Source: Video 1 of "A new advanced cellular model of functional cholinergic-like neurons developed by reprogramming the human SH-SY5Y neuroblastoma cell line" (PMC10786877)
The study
The authors grow SH-SY5Y cells mixed into a thin layer of growth-factor-reduced basement membrane matrix and test a new differentiation protocol ("3D DMAP2 Mix"): 7 days of pre-differentiation in Optimem with retinoic acid, then up to 40 days with NGF, neuregulin β1 and vitamin D3 added. They examine cell shape, electrical activity, synaptic markers, vesicles and mitochondria.

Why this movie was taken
It is part of the description of the neurite network during differentiation. It shows living cells at 10 days of differentiation (10 DIV); a companion movie shows 40 DIV. There is no fluorescent marker: this is digital phase contrast, a label-free greyscale view of cell bodies and neurites. One field, single panel, Operetta CLS with 63× objective, 37 °C and 5% CO2. One image every 5 min for 18 h (217 frames). No clock or scale bar is evident in the frames supplied. The culture is three-dimensional, so some objects may lie out of focus.

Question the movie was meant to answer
How do the neurites and the network they form behave over hours at this stage of differentiation?

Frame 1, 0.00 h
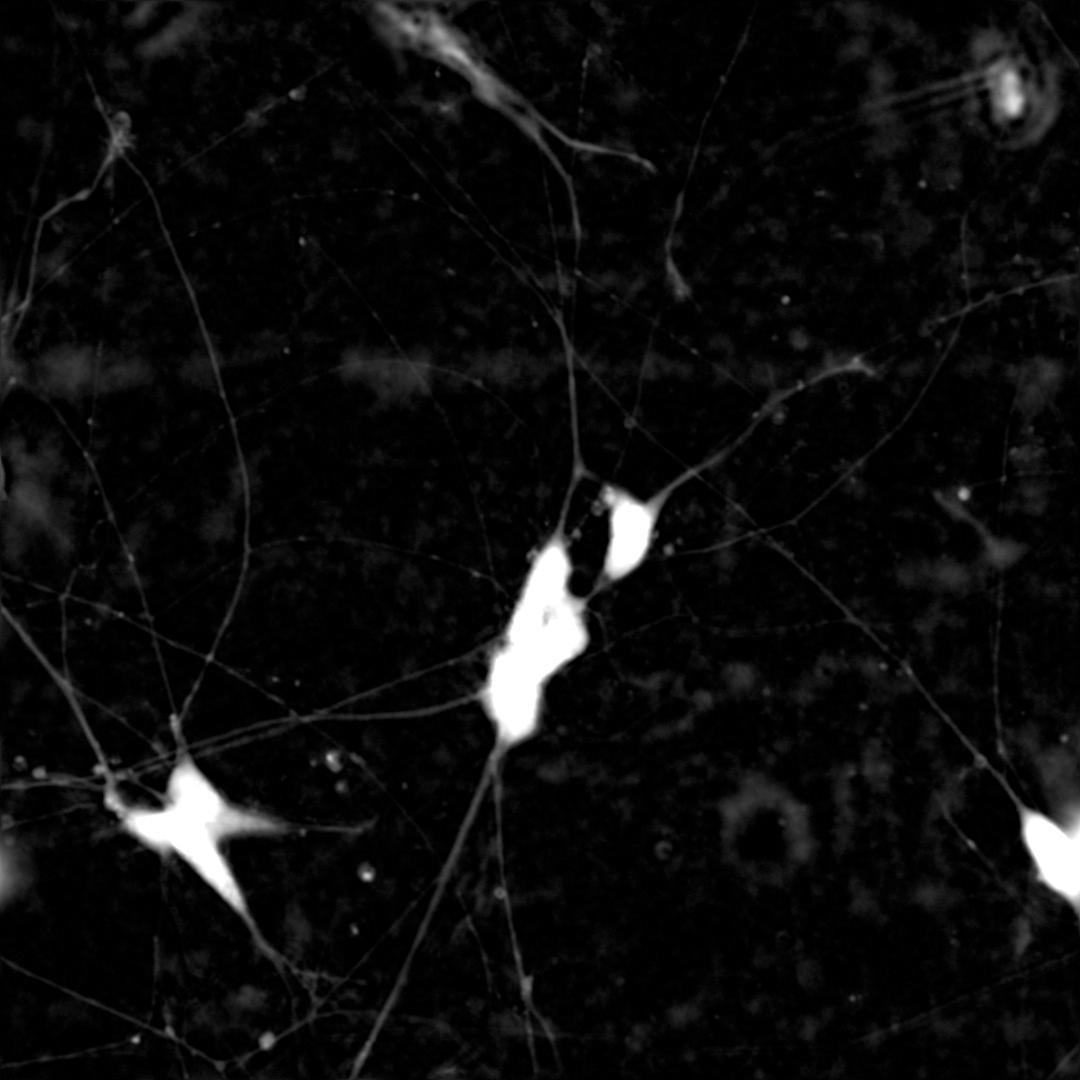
These SH-SY5Y neuroblastoma cells are leaving a proliferative state for a neuron-like one. In this line, retinoic acid acts through nuclear receptors to favour cell-cycle exit and neurite growth, while NGF and neuregulin signal through Trk and ErbB receptors to support survival and outgrowth. Each neurite has a microtubule core that carries organelles and vesicles. At its tip an actin-rich growth cone probes the matrix, advancing where adhesion holds and retracting where it fails. The movie asks whether these processes extend, withdraw, branch or stabilise over 18 h.

The cells have already built a sparse network. A central group of closely apposed somata sends processes in several directions, and a multipolar cell nearby tapers into several neurites. A cell at the field's edge extends a long, straight neurite toward the group, its straightness suggesting tension. Finer processes cross the spaces between cells and carry small swellings, possibly varicosities holding transported cargo. Several processes end in widened tips resembling growth cones, including the thick one from the soma beside the group, so outgrowth is probably unfinished. Contrast here reflects optical thickness, so crossings cannot be called synapses, nor neurites axons or dendrites; some apparent endings may simply leave the focal plane.

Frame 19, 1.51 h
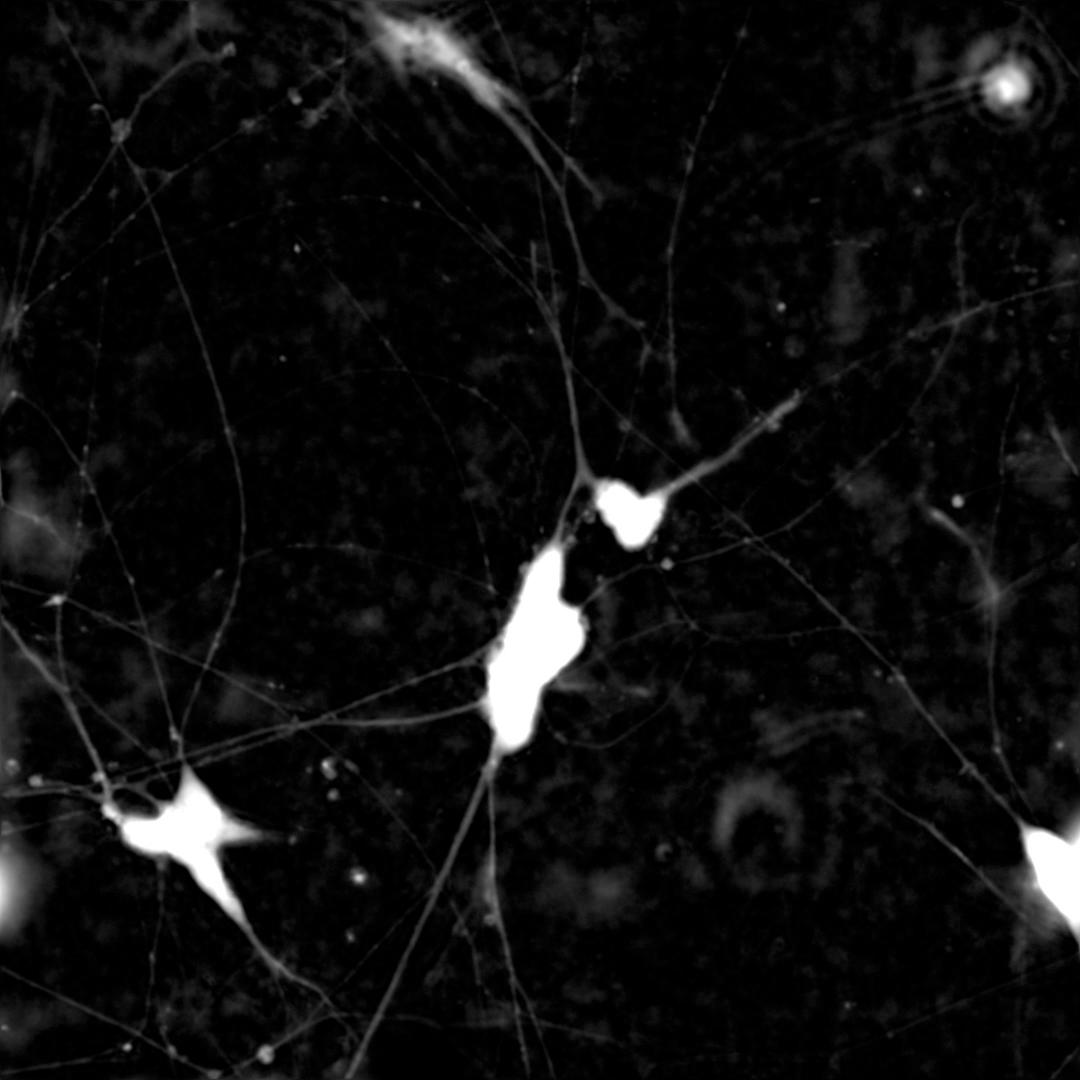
The network is remodelling at its free tips while most of its long shafts hold their course, so exploration and stability coexist within single cells. The multipolar cell's lateral process reaches out and bends during the first half hour, then collapses to a short stub by about 1 h, while its other neurites persist. That is quick for a neurite and probably reflects weak tip adhesion, with actomyosin contraction outpacing microtubule support.

Other tips advance. The free-ended neurite above the lone soma grows toward it by more than a soma length, and a growth cone at the upper-left branch point sends out a new branch. The upper cell loses one side branch early and later extends another along its shaft.

The lone soma rounds and shifts away from the group, losing its visible lower link as its thick process shortens and its spread tip narrows. Contraction of the process could be pulling the soma, although detachment of the link would look similar.

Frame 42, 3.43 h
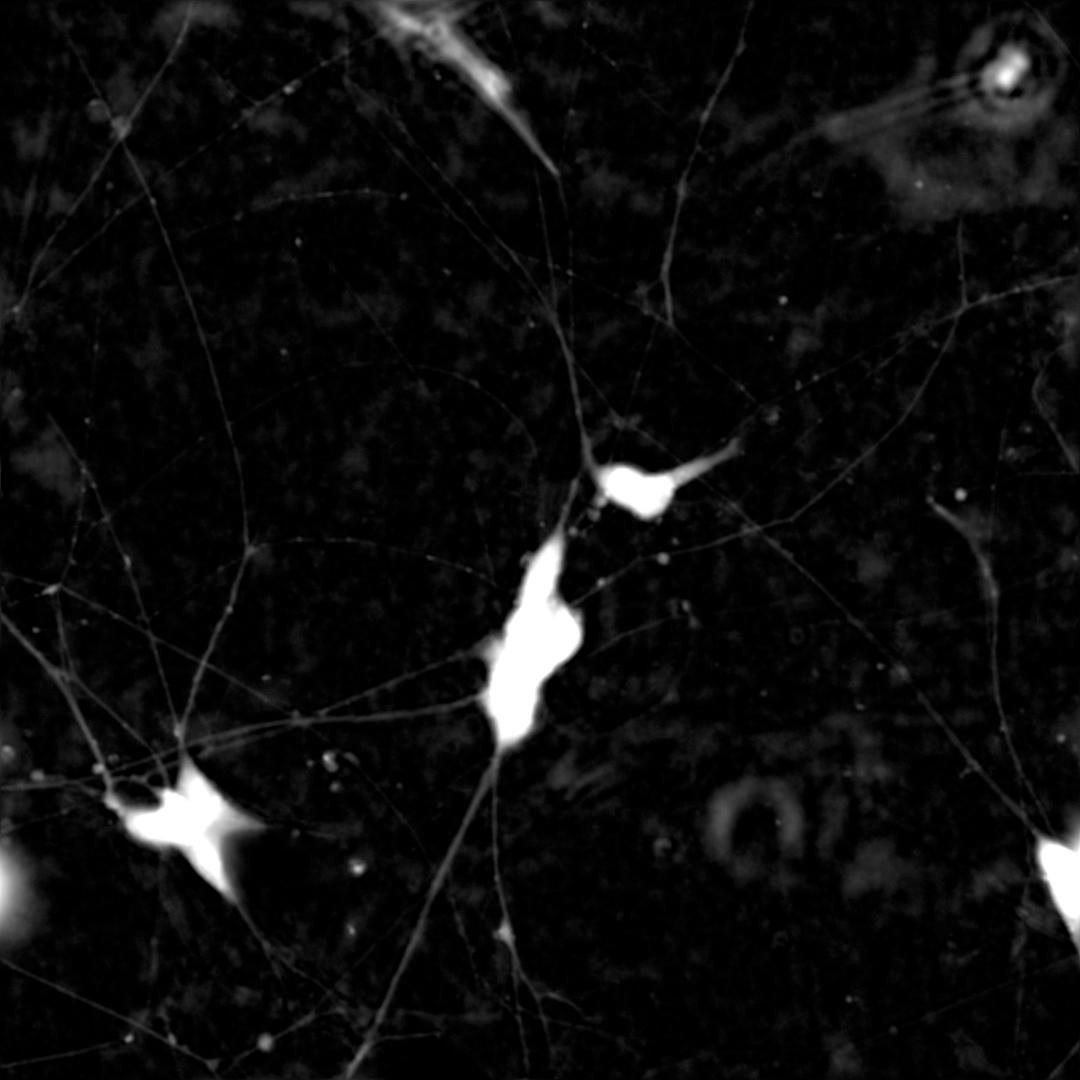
The free tips keep cycling between growth and collapse without making lasting ground. The multipolar cell's lateral stub goes on shrinking until about 2.0 h, rebuilds within roughly half an hour, holds, and is lost again between about 3.3 and 3.43 h. Regrowth and withdrawal are therefore both quick, which fits a cell that can rebuild after failure and a tip that never anchors firmly.

The neurite approaching the lone soma goes further first: its tip meets the thick process by about 1.8 h, passes beyond it by about 2.3 h, then pulls back after 3.0 h. It may have crossed at another depth, so contact is unproven. The upper cell's long process fluctuates, then withdraws sharply after 2.76 h. The lone soma's thick process shortens further as the soma stretches along its axis, consistent with tension between them.

The shafts persist but carry load. The long neurite rising from the multipolar cell changes from a smooth curve to an angle where a finer neurite meets it, suggesting adhesion and lateral pull there. A swelling on a neurite below the group condenses and shifts distally, possibly cargo or a travelling actin-rich wave.

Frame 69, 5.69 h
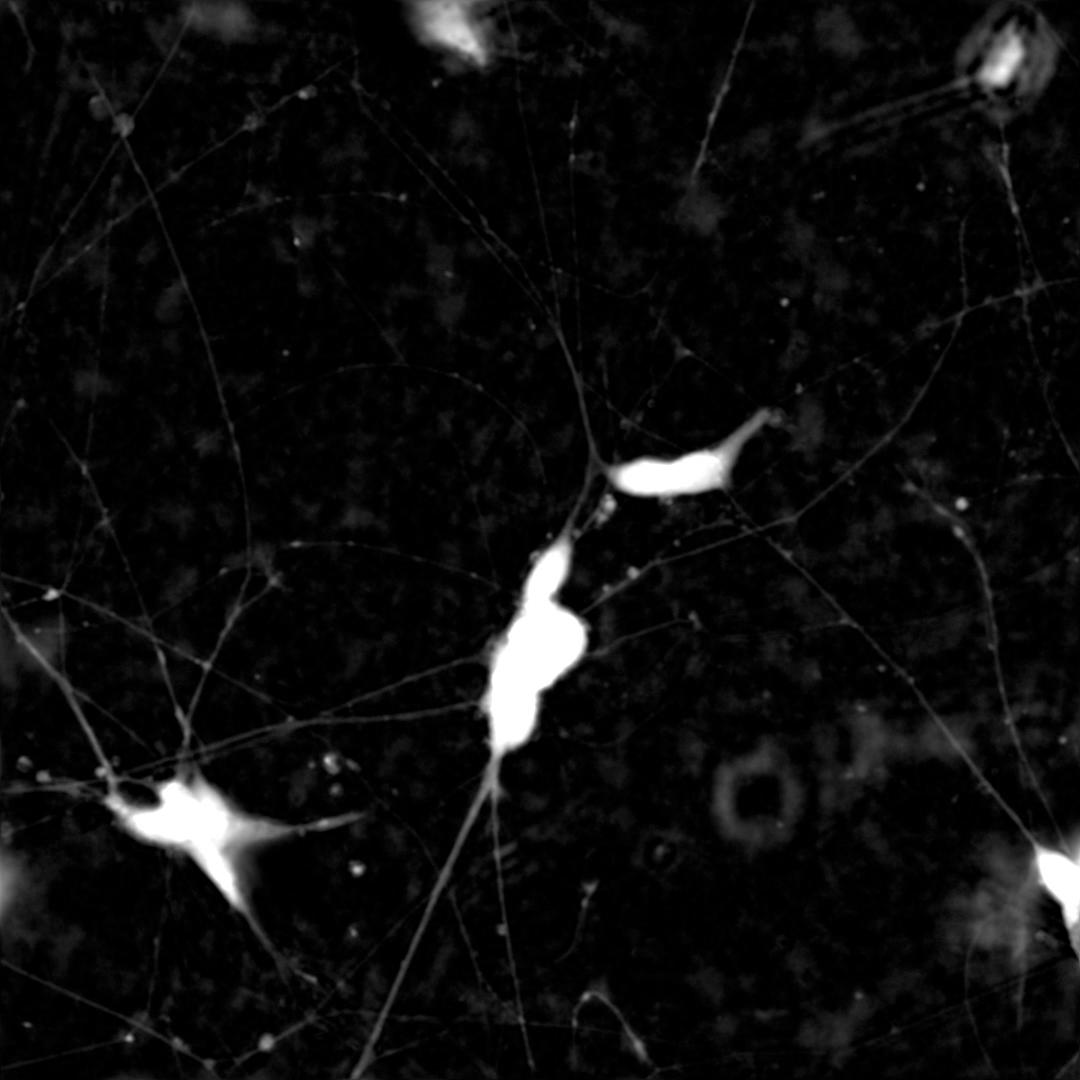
[5.69 h] The lone cell is probably moving its body into its thick process. Its soma stretches along that axis and the process shortens by 4.52 h, then a slender tip extends again beyond the earlier reach by 5.69 h. The rear stays close to the neurite junction, so this looks like traction at the front, possibly with actomyosin squeezing behind.

The multipolar cell regrows its lateral process by 3.85 h and keeps it, despite partial shortening around 4.94 h. With its base now thicker, this third attempt may be consolidating, which qualifies my remark that the tips make no lasting ground.

Elsewhere, gain and loss run in parallel. A neurite from the edge climbs across the long neurite toward the out-of-focus cell. The upper cell's process withdraws, fast then slowly, while fine threads below it persist. The free neurite above the lone soma swings sideways, then retracts sharply after 4.94 h. The edge cell's growth cone spreads and narrows with little net advance.

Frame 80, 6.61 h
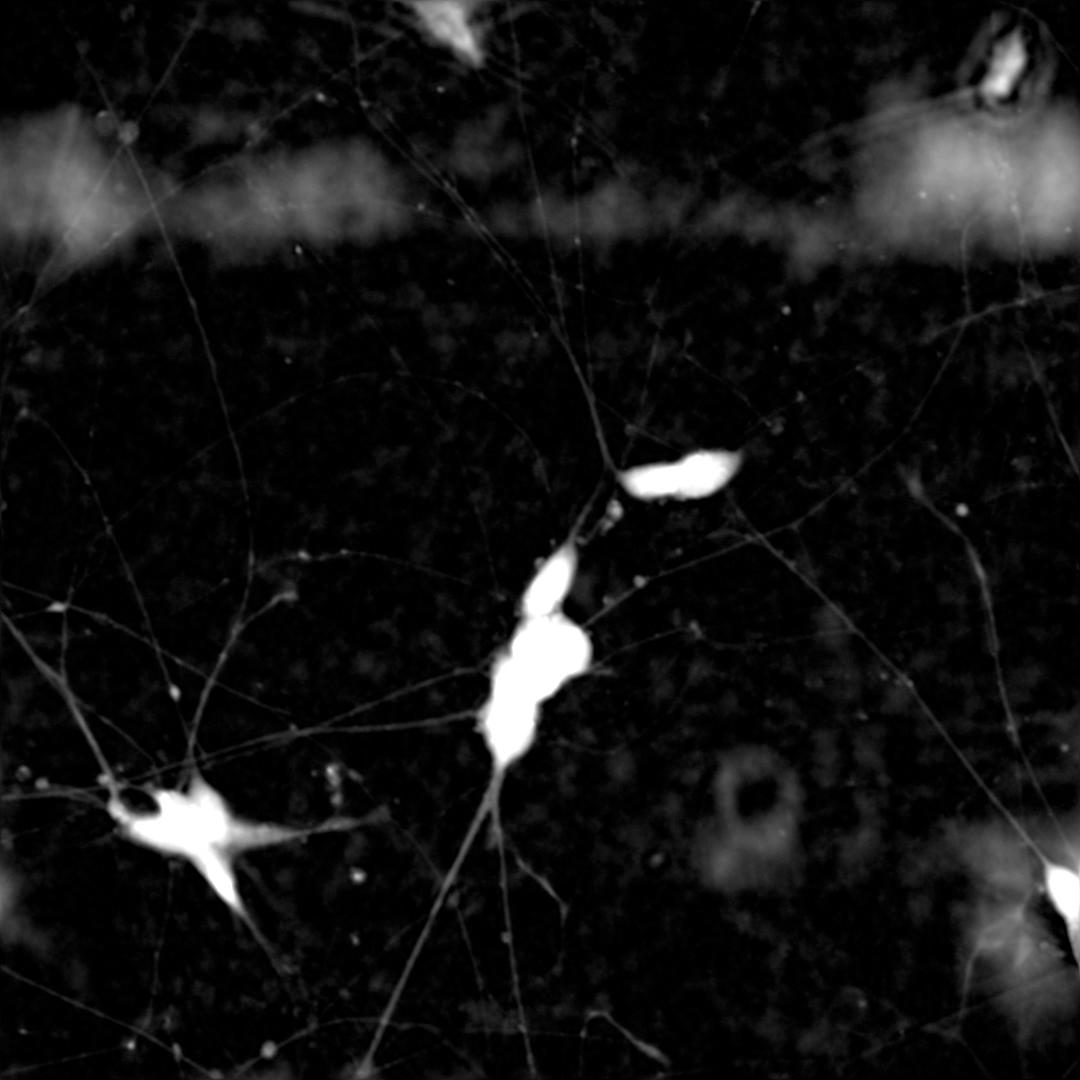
The lone cell has given up its leading process and gained only a little ground. The process holds until about 6.03 h, thins to a taper by 6.20 h and is absorbed into the soma by 6.61 h, while the rear of the soma advances slightly and the neurite junction behind it is drawn along. The pull on the junction suggests mechanical coupling. Front adhesion may have failed, letting contraction return the process to the soma, although a cell rounding up for another reason would look the same. My earlier reading of traction-led migration is therefore only partly supported.

The multipolar cell's lateral process thins and shortens by about 6.1 to 6.2 h, then extends past its earlier reach by 6.5 h. It recovers without falling back to a stub, so the third attempt survives, but its tip is still cycling.

The free neurite above the lone soma keeps withdrawing, almost leaving the field. Below the group, a side branch appears along a thin neurite from about 6.28 h, through either new sprouting or the joining of a nearby fine process. The hazy band makes neurite loss beneath it unreadable.

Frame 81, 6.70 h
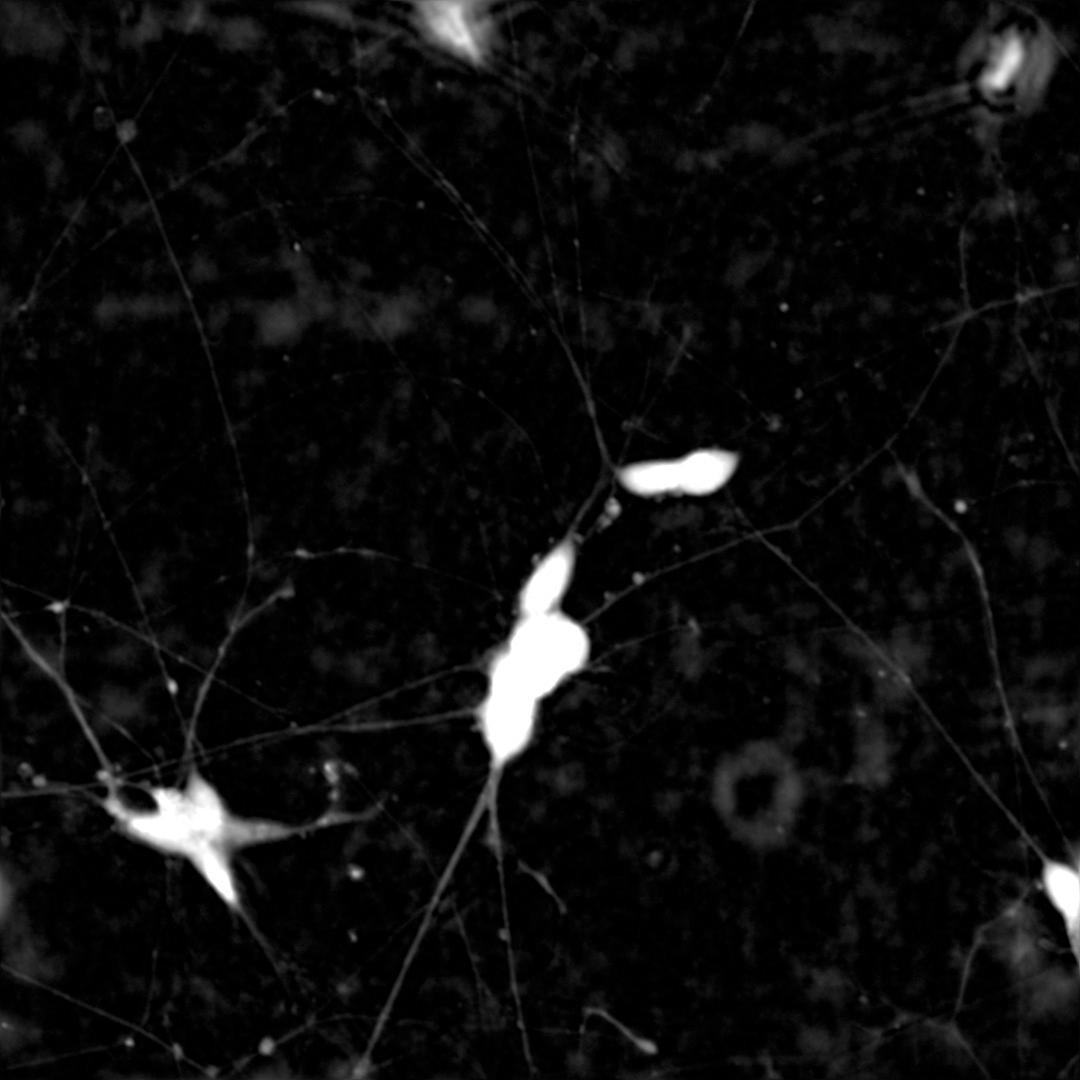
The edge cell's growth cone appears to have reached the long neurite running out from the central group. A fine extension now bridges the gap in front of the cone, and the neurite, a smooth curve 5 min ago, bends to an angle where they meet. The cone itself has barely advanced, so this is probably a filopodium touching and gripping the shaft and pulling on it. The neurite runs straighter on either side of the bend, which fits local tension. Two processes overlapping at different depths could look similar, and nothing here shows a synapse; whether the link lasts will be the test.

With the hazy band gone, the neurites beneath it prove continuous. The haze had concealed them, and there was no broad loss there. It cleared too abruptly to be cell movement.

The lone soma stays compact and the multipolar cell's lateral process holds its length, so neither has reversed course in this short interval.

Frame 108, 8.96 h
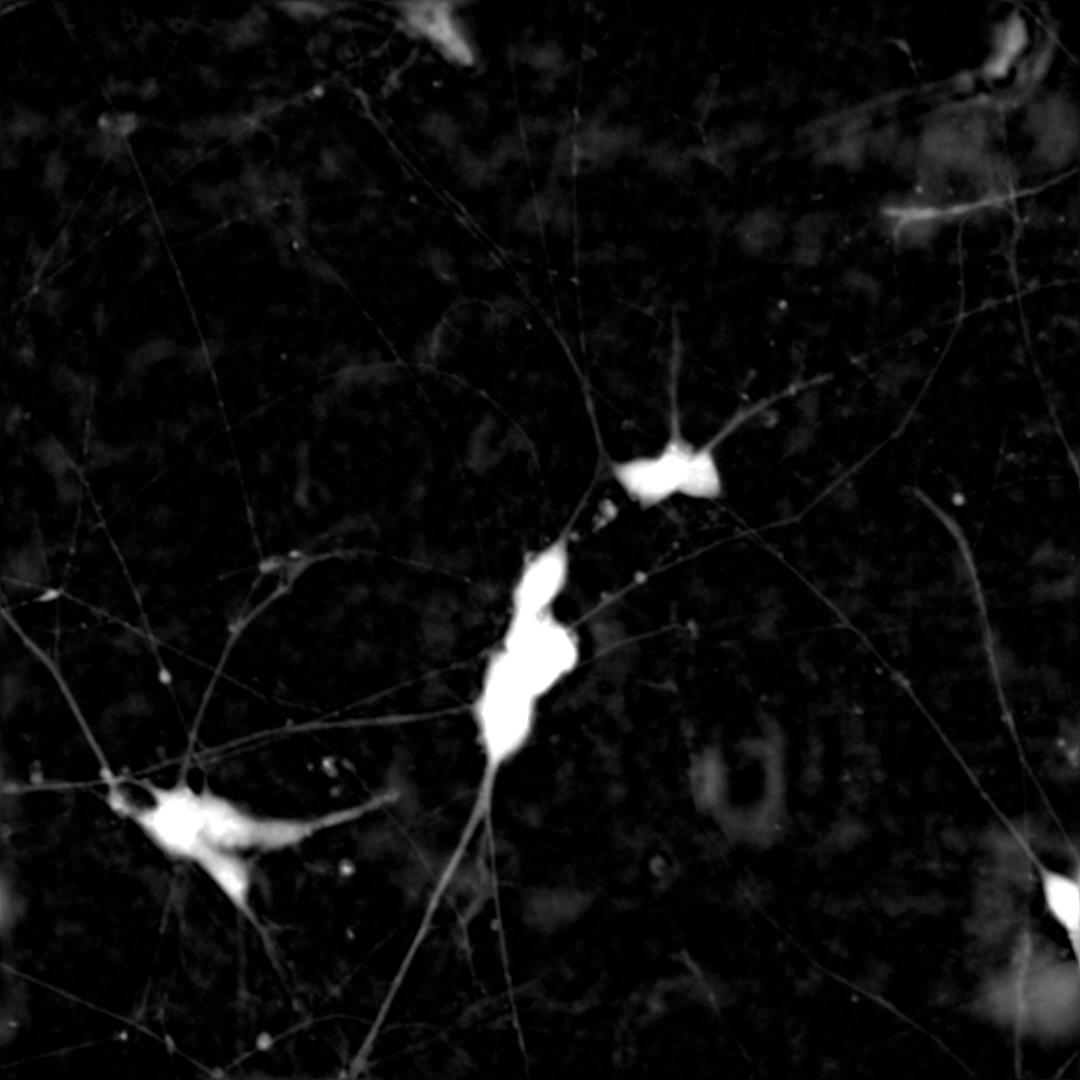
The lone soma's outer half has most likely divided. It rounds into a sphere by about 6.9 h, stays round until about 7.5 h, and splits into two smaller lobes side by side by 7.7 h. The lobes then flatten and put out fine protrusions from 8.20 h; two long neurites stand there by 8.96 h. This implies that some cells at 10 DIV still cycle and can rebuild processes within about an hour. The inner half barely changes, so "lone soma" was probably two cells. Chromosomes are not visible, so blebbing or strong contraction remains possible. I now read the process withdrawal before 6.61 h as probable mitotic rounding.

The multipolar cell's lateral process thins to a thread by about 8 h but keeps its reach. From about 8.3 h a swelling moves out from the soma and thickens the shaft, so cytoplasm or a cell body is refilling a surviving process rather than building a new one.

The edge cell's cone first advances to the neurite and stays joined to it from about 7.1 to 7.7 h, then tapers and withdraws, leaving the neurite still angled. The link lasted about an hour, and something else may now hold the bend. Above it, another growth cone enters from outside at about 7.1 h, advances steadily, then slows after 8.54 h.

